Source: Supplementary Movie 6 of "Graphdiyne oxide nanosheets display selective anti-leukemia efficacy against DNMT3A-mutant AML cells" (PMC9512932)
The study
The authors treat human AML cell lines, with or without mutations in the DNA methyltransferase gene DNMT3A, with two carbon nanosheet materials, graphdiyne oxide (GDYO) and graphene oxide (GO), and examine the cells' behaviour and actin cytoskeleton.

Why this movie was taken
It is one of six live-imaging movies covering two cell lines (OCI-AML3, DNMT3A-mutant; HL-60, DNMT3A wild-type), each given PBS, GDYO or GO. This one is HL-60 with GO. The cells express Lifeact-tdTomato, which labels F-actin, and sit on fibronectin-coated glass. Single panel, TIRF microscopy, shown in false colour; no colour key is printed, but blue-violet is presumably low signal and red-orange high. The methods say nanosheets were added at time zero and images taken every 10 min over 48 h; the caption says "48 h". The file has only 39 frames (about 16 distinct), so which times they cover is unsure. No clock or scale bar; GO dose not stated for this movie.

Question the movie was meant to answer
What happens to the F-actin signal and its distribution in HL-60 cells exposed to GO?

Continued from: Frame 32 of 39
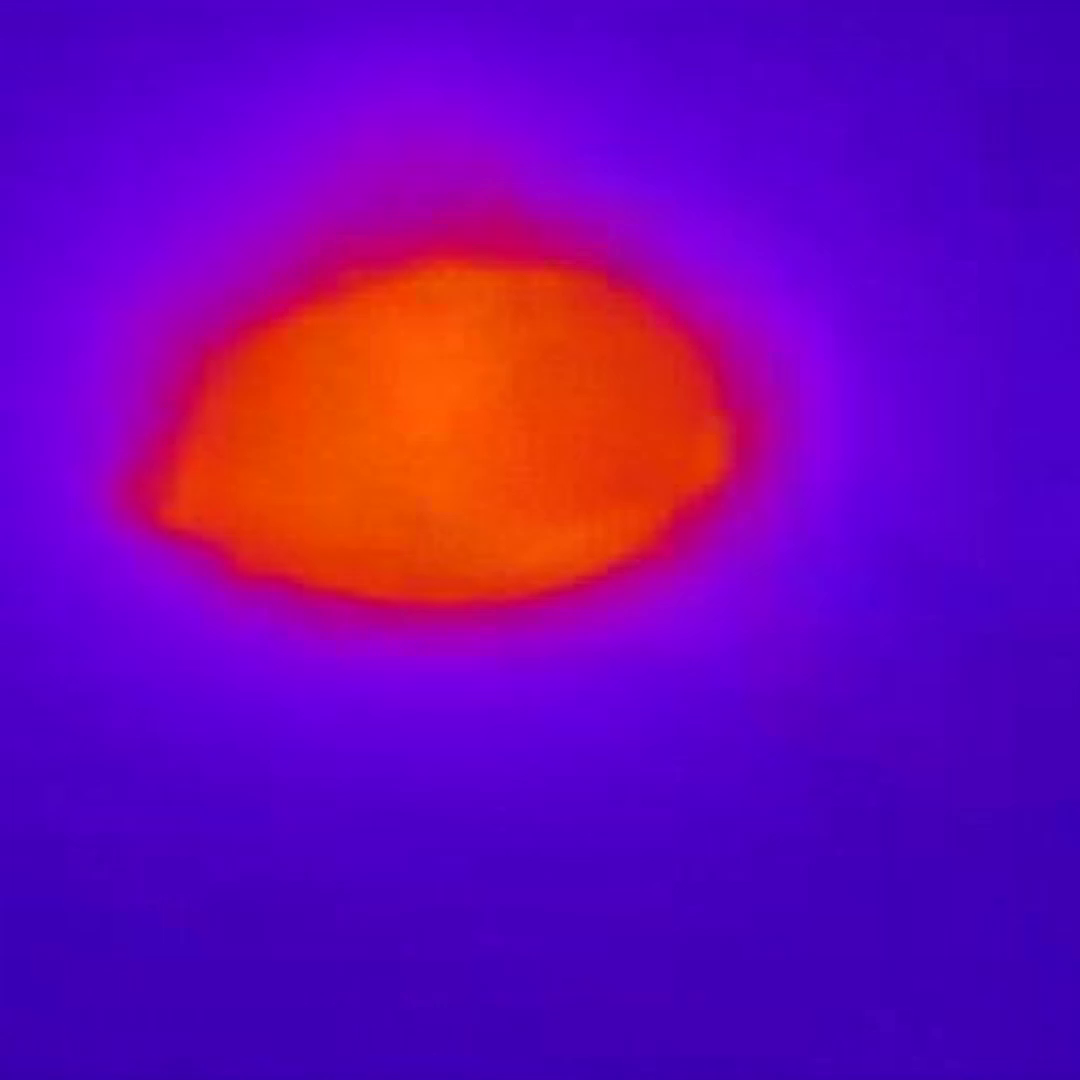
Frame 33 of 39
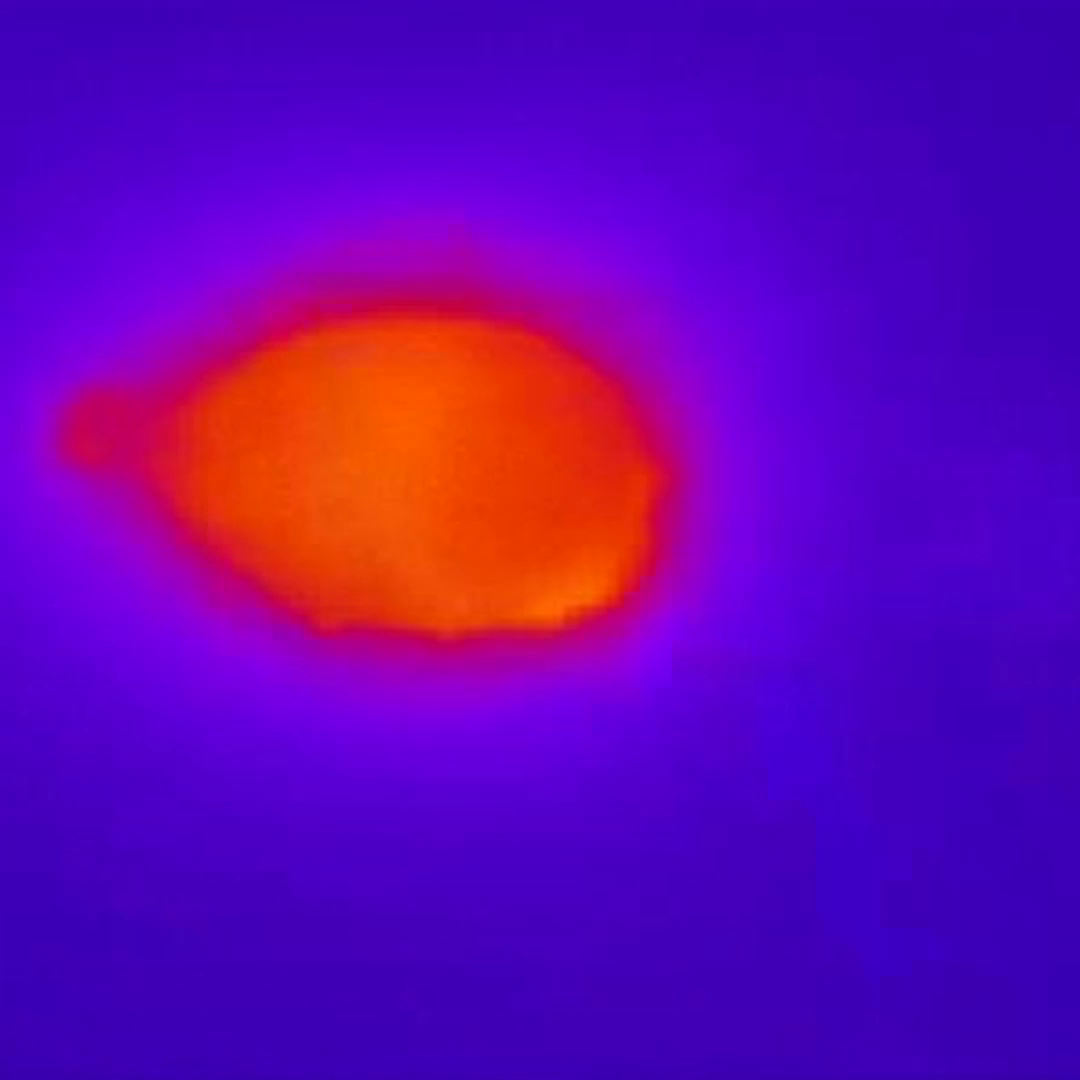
The HL-60 cell is contracting its main contact while pushing out a rounded knob at the end opposite the ruffled one. The bright footprint has shrunk by about an eighth as the ruffled end's tip and one long flank withdrew. The knob sits on a short neck beyond the previous contact, so it is more likely a new extension than a retraction remnant. Its Lifeact signal is roughly half that of the body, which fits a bleb, in which pressure pushes out membrane still poor in F-actin, or a thin, poorly attached protrusion. Dim Lifeact does not prove low actin here: in migrating neutrophil-like HL-60 cells, Lifeact fails to accumulate in lamellar pseudopods (PMC5614560), so a branched-actin protrusion could look the same.

At the corner between the ruffled end and the other flank, the faint Lifeact band has become a compact bright crescent, about 15% above the interior, on a slightly advanced margin. This weakens my reading of the band as leftover actin; local filament assembly, a denser cortex or folded membrane could each produce it. Drift may explain some of the flank shifts, but not the knob or the crescent. F-actin is being redistributed rather than lost under graphene oxide.

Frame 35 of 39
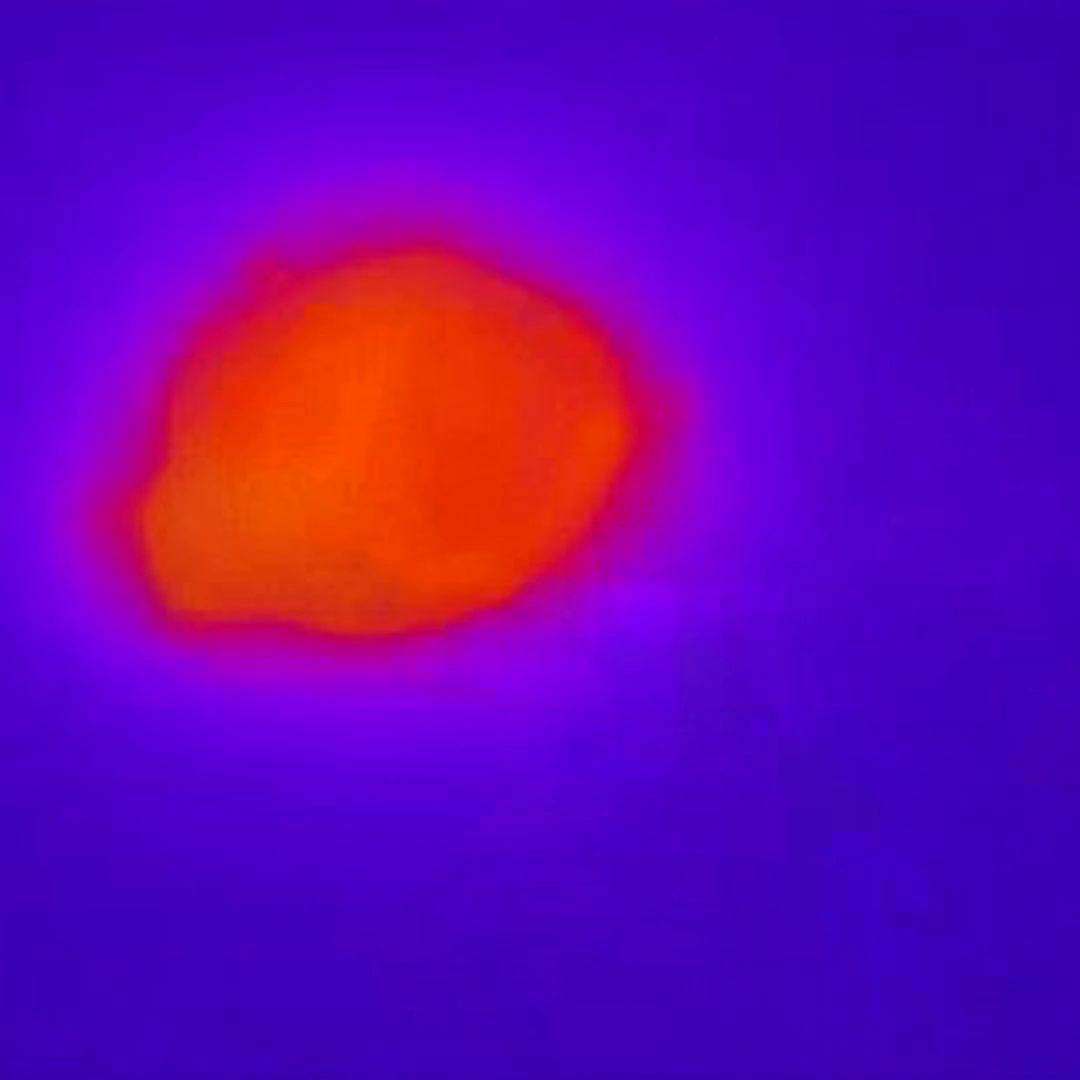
The HL-60 cell has taken its knob back and re-spread over the fibronectin, rounding up first and then extending a broad lobe at one corner of the end opposite the ruffled one. The contact regained just under a tenth of its area, mainly by widening across both flanks. The knob's loss without a visible remnant fits a retracted bleb or a poorly attached protrusion. The later lobe is blunt and continuous with the footprint, so it is more likely spreading held by new adhesions, probably driven by branched actin.

The bright F-actin crescent faded to a diffuse band as its corner withdrew, so it did not support lasting advance. That fits contraction or folded membrane at least as well as a short-lived ruffle.

Lifeact signal is a few percent dimmer inside the contact than when the knob was out, and about an eighth below the start above background. The PBS-treated HL-60 cell shows at least as large a decline by the same point in its movie, so fading is not peculiar to graphene oxide; bleaching is a likely contributor, and thinner spreading or focus could add. Continued reshaping argues against actin collapse.

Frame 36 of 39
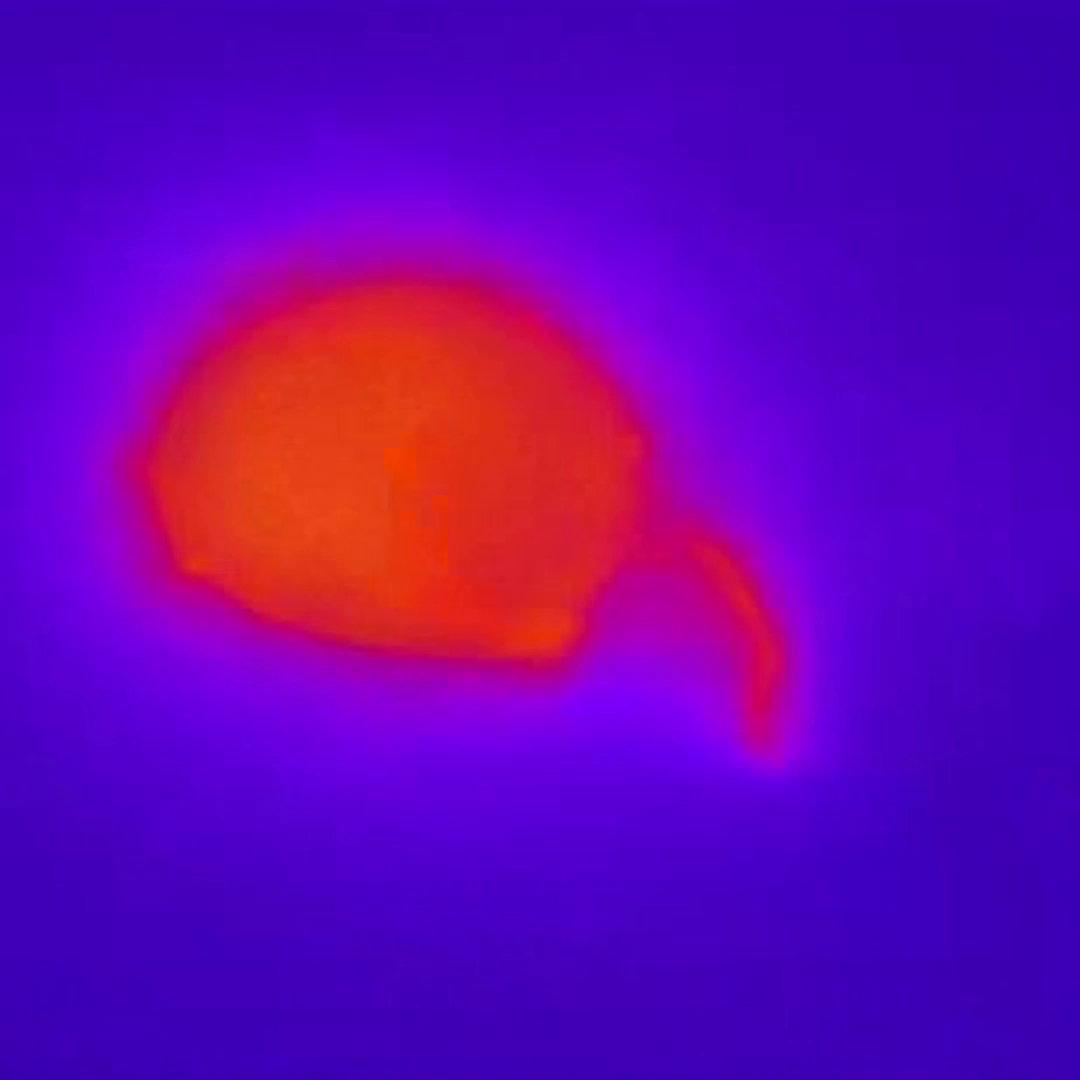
The HL-60 cell has thrown out a long, curved arm from its ruffled end, reaching almost half the body's length beyond the contact. The place held only background haze in the previous image, so the arm is more likely a new extension than a retraction tail, though a process already raised above the glass could have come down into the TIRF field. Lifeact signal follows its outer, convex edge, with a dim web on the inner side joining it to the body through a faint neck. The bright edge could be a bundled or folded rim on a thin, weakly attached sheet. Arp2/3-driven growth may have pushed it out, but Lifeact cannot show this. The GDYO-treated HL-60 cell also sends out a curved arm, so the shape is not specific to graphene oxide.

F-actin has also gathered at the corner beside the arm as that margin advanced. The lobe at the opposite end has withdrawn, so the new adhesions I proposed there did not hold it. The main contact is about the same size. Its interior has dimmed more in this step than in any before, yet only by about 7% above background, which leaves loss, focus and bleaching unresolved. The cell can still build F-actin-rich extensions under graphene oxide.

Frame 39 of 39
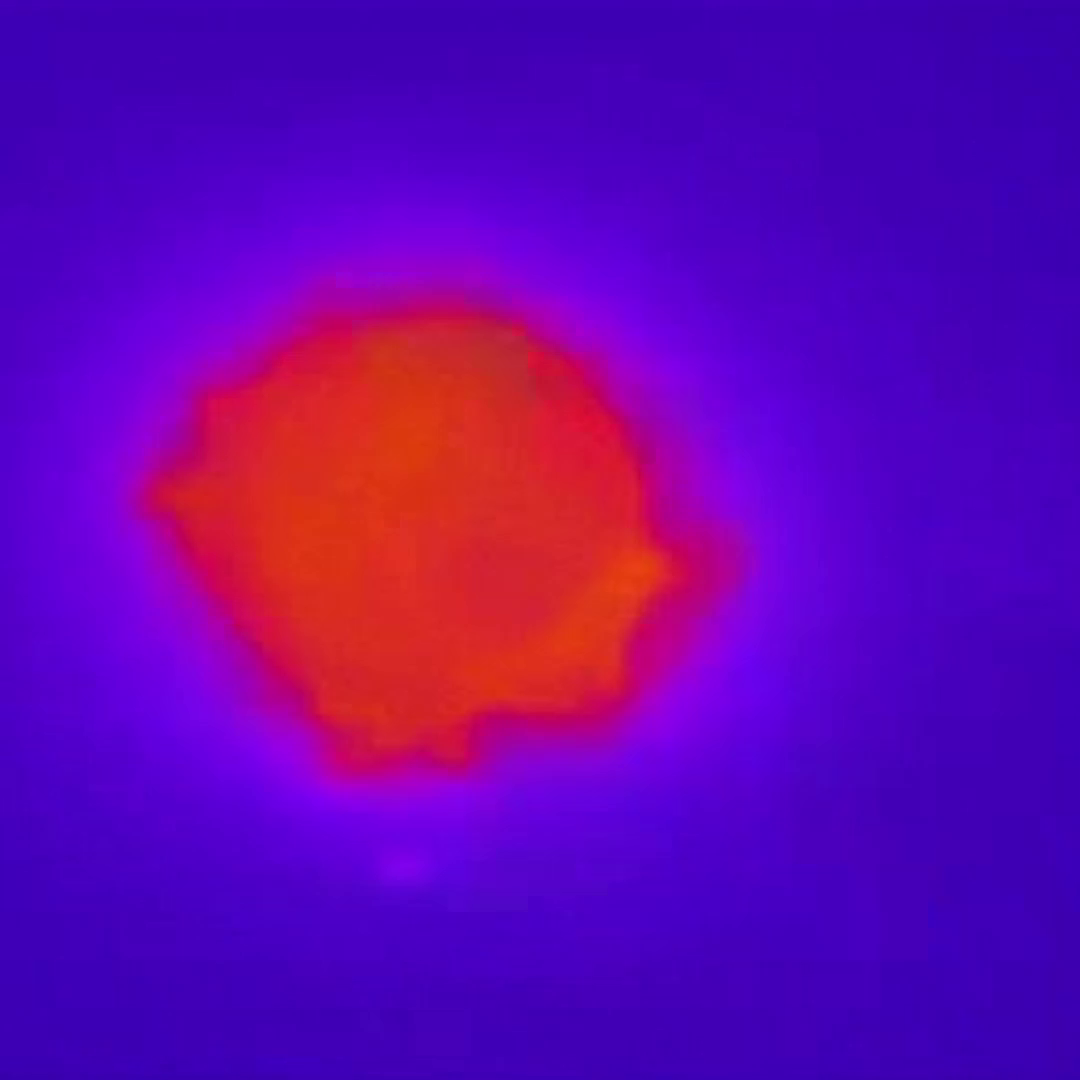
The HL-60 cell has lost its long arm and, after briefly rounding up, spread again along the flank beside it. The arm vanished by the next image, leaving an F-actin-rich nub near its base and no visible fragment. It was probably pulled in for lack of firm adhesion, though lifting off or detachment remains possible.

As the main contact narrowed, dim projections appeared on that flank and, fainter, at both ends. The flank then shows blunt, jagged lobes around the place of its projection, and the ends keep small points; the contact is back to about its earlier area. Exploratory protrusions may have gained adhesion and widened, probably by branched-actin assembly. A faint spot just beyond could be a shed tip, a raised process or debris.

F-actin forms a broad band inside the ruffled end, but only about 5% above the interior, so it has faded along with the rest. Interior signal above background is now about a fifth below its first level. The PBS-treated HL-60 cell loses about a quarter over its own movie and also keeps reshaping, so this fading needs no graphene oxide effect; bleaching is a likely contributor. The cell ends attached and still remodelling, without F-actin collapse, though one cell per treatment cannot exclude a subtler effect.

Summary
The HL-60 cell balances actin-driven protrusion and integrin attachment to fibronectin, which hold its edge out, against cortical myosin tension, which pulls it in. This machinery is known from other leukocytes; the movie shows only Lifeact signal and cell shape. It contains 16 different images, the first two held through frames 1-16 and 17-25, so I cite frames, and short-lived events between images are unseen.

The cell starts attached and oval, with F-actin patches at its ruffled end (frame 1). Its footprint is about 40% larger in frame 17, then a third smaller (26), and a small patch appears beyond the ruffled end, joined by a dim bridge (27). The patch is gone by frame 28, and F-actin-rich lobes form at that end by frame 30. A dim knob at the opposite end (33) is lost before the cell re-spreads (35). A long arm appears at the ruffled end (36) and vanishes by the next image. The cell finishes jagged and still attached (39), near its starting area. It changes which side it extends without settling into stable polarity.

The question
F-actin signal persists and repeatedly changes place: edge patches (frame 1), lobes (30), crescent (33), arm (36) and a weak final band (39). Interior signal above background falls by about a fifth, judged from the colour scale and assuming fixed display settings. The PBS-treated HL-60 cell falls by about a quarter and the GDYO-treated one by about a fifth, so this fading is not specific to graphene oxide; bleaching is the simplest shared cause, though none was measured. Both companions also keep reshaping, and after allowing for shifts the PBS and graphene oxide cells change outline to a similar degree from image to image. Real loss looks different: in the companion movie of a DNMT3A-mutant OCI-AML3 cell with GDYO, the signal drops sharply and stays low. So this HL-60 cell shows no visible F-actin collapse under graphene oxide. One cell per treatment, an unstated dose and uncertain timing leave smaller effects open. In HeLa cells, graphene oxide disrupted the actin cytoskeleton in a dose-dependent way (PMC7521503), so the result here may depend on cell type or dose.

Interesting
The ruffled end repeatedly carries F-actin-rich structures after retracting (frames 1, 26, 30, 33, 36, 39). It may retain a local polarity or adhesion cue, although advance is not sustained. Confidence is low to moderate, because the cell could rotate between images. Imaging Rac activity and paxillin together over many cells would test for such a memory.

The cell may extend in two ways: the knob is rounded and dim (33), whereas the arm has a brighter rim (36). Blebbing and Arp2/3-driven protrusion could alternate. Confidence is low, because in neutrophil-like HL-60 cells Lifeact does not accumulate in lamellar pseudopods (PMC5614560), so brightness cannot separate the two. A membrane marker, faster imaging, and myosin II or Arp2/3 inhibition could.

Although the interiors fade alike, the PBS cell spreads by about a third, and its summed contact signal stays nearly level. The graphene oxide cell ends near its starting area, and its summed signal falls by about a quarter; the GDYO cell's falls by about a third. Nanosheets might limit spreading, or these may be ordinary differences between cells. Confidence is low. Contact area and Lifeact signal normalised to an actin-independent marker, in many cells per treatment, would decide.

